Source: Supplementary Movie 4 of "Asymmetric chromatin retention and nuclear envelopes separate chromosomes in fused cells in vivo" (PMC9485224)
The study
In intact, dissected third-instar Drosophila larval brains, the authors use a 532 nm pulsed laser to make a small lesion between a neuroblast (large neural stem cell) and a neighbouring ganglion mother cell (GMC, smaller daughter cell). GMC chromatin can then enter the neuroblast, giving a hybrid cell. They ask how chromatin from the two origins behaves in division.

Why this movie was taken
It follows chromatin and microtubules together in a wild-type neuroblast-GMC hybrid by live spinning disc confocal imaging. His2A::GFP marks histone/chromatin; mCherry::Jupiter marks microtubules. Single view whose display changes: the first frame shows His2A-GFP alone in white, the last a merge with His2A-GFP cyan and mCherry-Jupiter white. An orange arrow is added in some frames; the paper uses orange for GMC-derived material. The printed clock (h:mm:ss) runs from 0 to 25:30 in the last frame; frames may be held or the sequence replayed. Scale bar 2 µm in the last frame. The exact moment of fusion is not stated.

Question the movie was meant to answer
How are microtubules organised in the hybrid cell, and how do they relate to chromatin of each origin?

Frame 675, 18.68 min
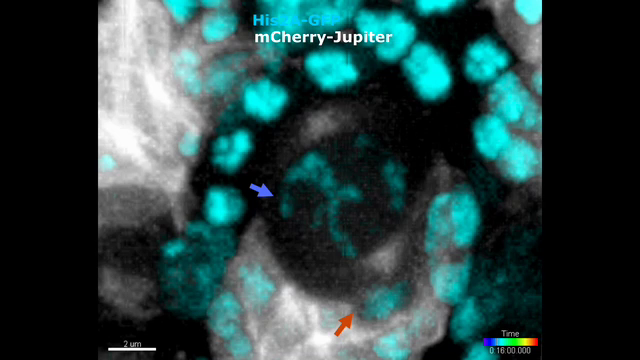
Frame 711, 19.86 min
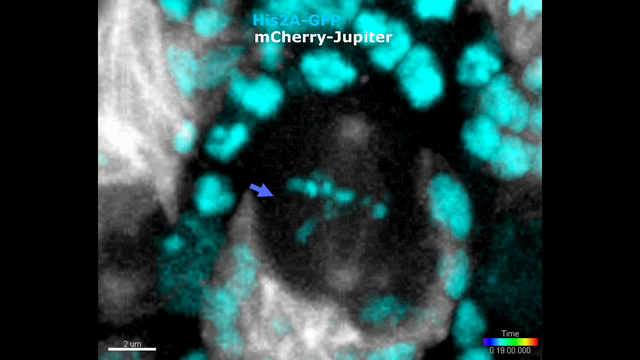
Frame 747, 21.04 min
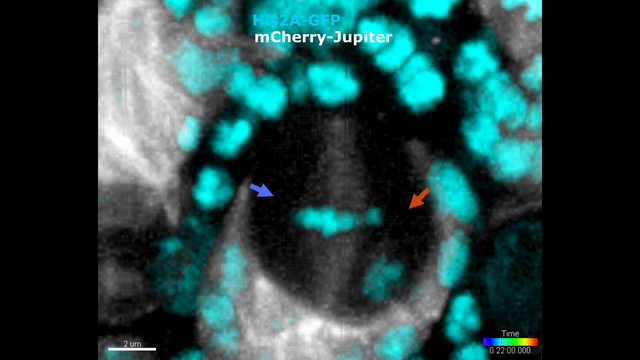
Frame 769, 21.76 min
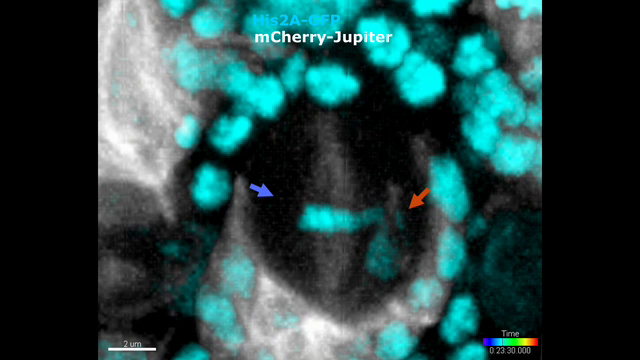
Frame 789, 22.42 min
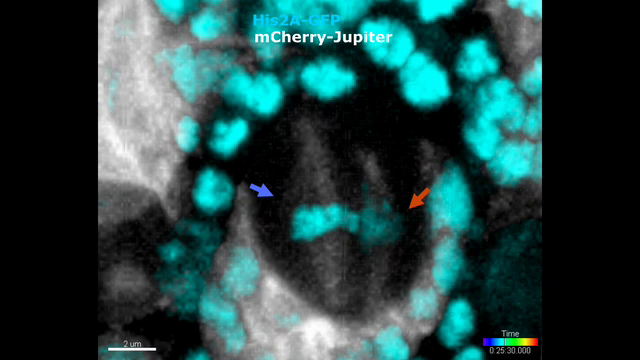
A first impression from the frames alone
A second microtubule array forms late at the GMC chromatin and runs alongside the finished neuroblast spindle. Seen: the space beside the spindle is empty of fibres until a faint Jupiter patch appears against the GMC chromatin at about 22:00. It becomes a streak by 23:00-23:30 and a narrow half-spindle by 25:30, with no visible fibres joining it to the main spindle. Inference: the second genome is not captured by the existing spindle but gathers its own microtubules in shared cytoplasm, about four minutes out of phase. The near-parallel alignment needs either shared cortical cues or unseen cross-links. Known from the same study's other hybrid: a second pair of asters enters from the GMC side, so GMC centrosomes are the leading candidate, although chromatin-driven nucleation is not excluded here.

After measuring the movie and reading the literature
Donor chromosomes get their own late second spindle
In one fly neural stem cell fused with its small daughter, a separate spindle formed at the daughter's chromosomes a few minutes after the stem cell's own and swung nearly parallel to it; the source paper already shows this very cell.

What could not be tested comes first. This movie has no centriole marker, no z-stack and no perturbation, so the cause of the second array in this cell is inferred.

The array itself is real, in one of one cell here. In the microtubule channel a tracer finds almost nothing at 21:30, a patch at 22:00 and a long streak from 23:00. Its apical end climbs steadily while the donor chromatin follows it to the plate. A dark gap separates the two spindles on the apical side. Neighbouring cells barely move, and the authors' microtubule-only panel shows one spindle at 22:00 and two at 25:30.

Three details change. A focus of microtubule signal sits at the donor nucleus from 18:00 to 20:00, so the area is not empty before 22:00. That focus is weak: about three standard deviations above background, missed by one detector at 18:30, and faded before the streak grows. The array is not a half-spindle, because a basal half is resolved by 24:30. Absence of fibres joining it to the main spindle cannot be judged, because chromatin hides microtubules in this rendering. The angle between the arrays falls from about 33 to 8 degrees, then stands at 14 at the end, which is a frozen frame.

The best explanation is that centrosomes carried in with the donor nucleus built a late spindle. Two of three other wild-type hybrid movies show a second array from separate foci; Movie 14 shows none in the frames sampled, so this is not claimed for all hybrids. The unfused control shows one spindle. The paper's centriole marker found donor centrosomes pairing with each other in 12 of 12 parallel-spindle hybrids, and hybrids lacking functional centrosomes do not form clearly separate spindles. Assembly from chromatin alone remains possible.

None of this is new. The cell is Figure 2b. The paper cites the movie as an example of parallel spindles, draws a late second spindle, and plots the delay and the convergence. By my count about 4 of 16 plotted hybrids are late, so the delay is the minority case. A supplementary figure tracks a donor centrosome moving apically in another hybrid. Cow zygotes also build two spindles, often from pronuclei that enter mitosis out of step, and then align them.

What remains is one faint early focus in one cell. If it is a donor aster, the delay would lie in reaching the chromatin. Testing that needs centriole and envelope markers together.

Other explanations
(a) Chromatin-driven nucleation without centrosomes, about 13%. For: no bright pole, the 22:00 patch lies against chromatin, and bovine zygotes use such a route. Against: the earlier focus, the tip running ahead of the chromatin, and the asl hybrids. Not excluded.
(b) Fibres splayed from the NB spindle, about 5%. Against: starts at the GMC side with opposite tilt, and an apical gap of 10-14 against peaks of 49-57. Basally, contact or shared fibres cannot be excluded.
(c) Cytoplasm of a neighbour or a focus change, about 2%. Against: the streak moves with GMC chromatin, neighbours shift at most about 4-5 px. No z-stack to settle it.
(d) Merge artefact, under 1%: Fig 2b shows the array in a Jupiter-only panel.
Alignment by cortical cues versus cross-links: cannot tell.

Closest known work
Nearest: PMC9485224 (source, opened): the same cell, same reading, lag and convergence plotted across hybrids. Left as new: only a faint early focus at the GMC nucleus in this one cell.
PMC8563290 (opened, passages): bovine zygotes form two spindles in shared cytoplasm, with NEBD asynchronous by 2.5-7.5 min in 19 of 21 live zygotes, then align in parallel. Same: lag and alignment. Differs: zygote, chromosome-driven with minor centrosome input.
PMC8491657 (not opened; abstract only): persisting mitotic nuclear envelope in fly neural stem cells.
Two-spindle vertebrate cells (Rieder) are named in the review file; my search did not return that paper.

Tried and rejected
Half-spindle: rejected, basal half by 24:30. Empty space before 22:00: rejected, though the focus is weak. Drift as the cause of the streak: rejected. Trends after frame 789: rejected, held image. Lengths in micrometres: abandoned, scale bars disagree. Steady convergence: rejected, the angle reaches 8 degrees at 24:30 and is 14 at 25:30. Difference-of-Gaussians maximum as a null: it went against the focus but its regions touch bright neighbours, so it is inconclusive. Cross-links between spindles: not testable.

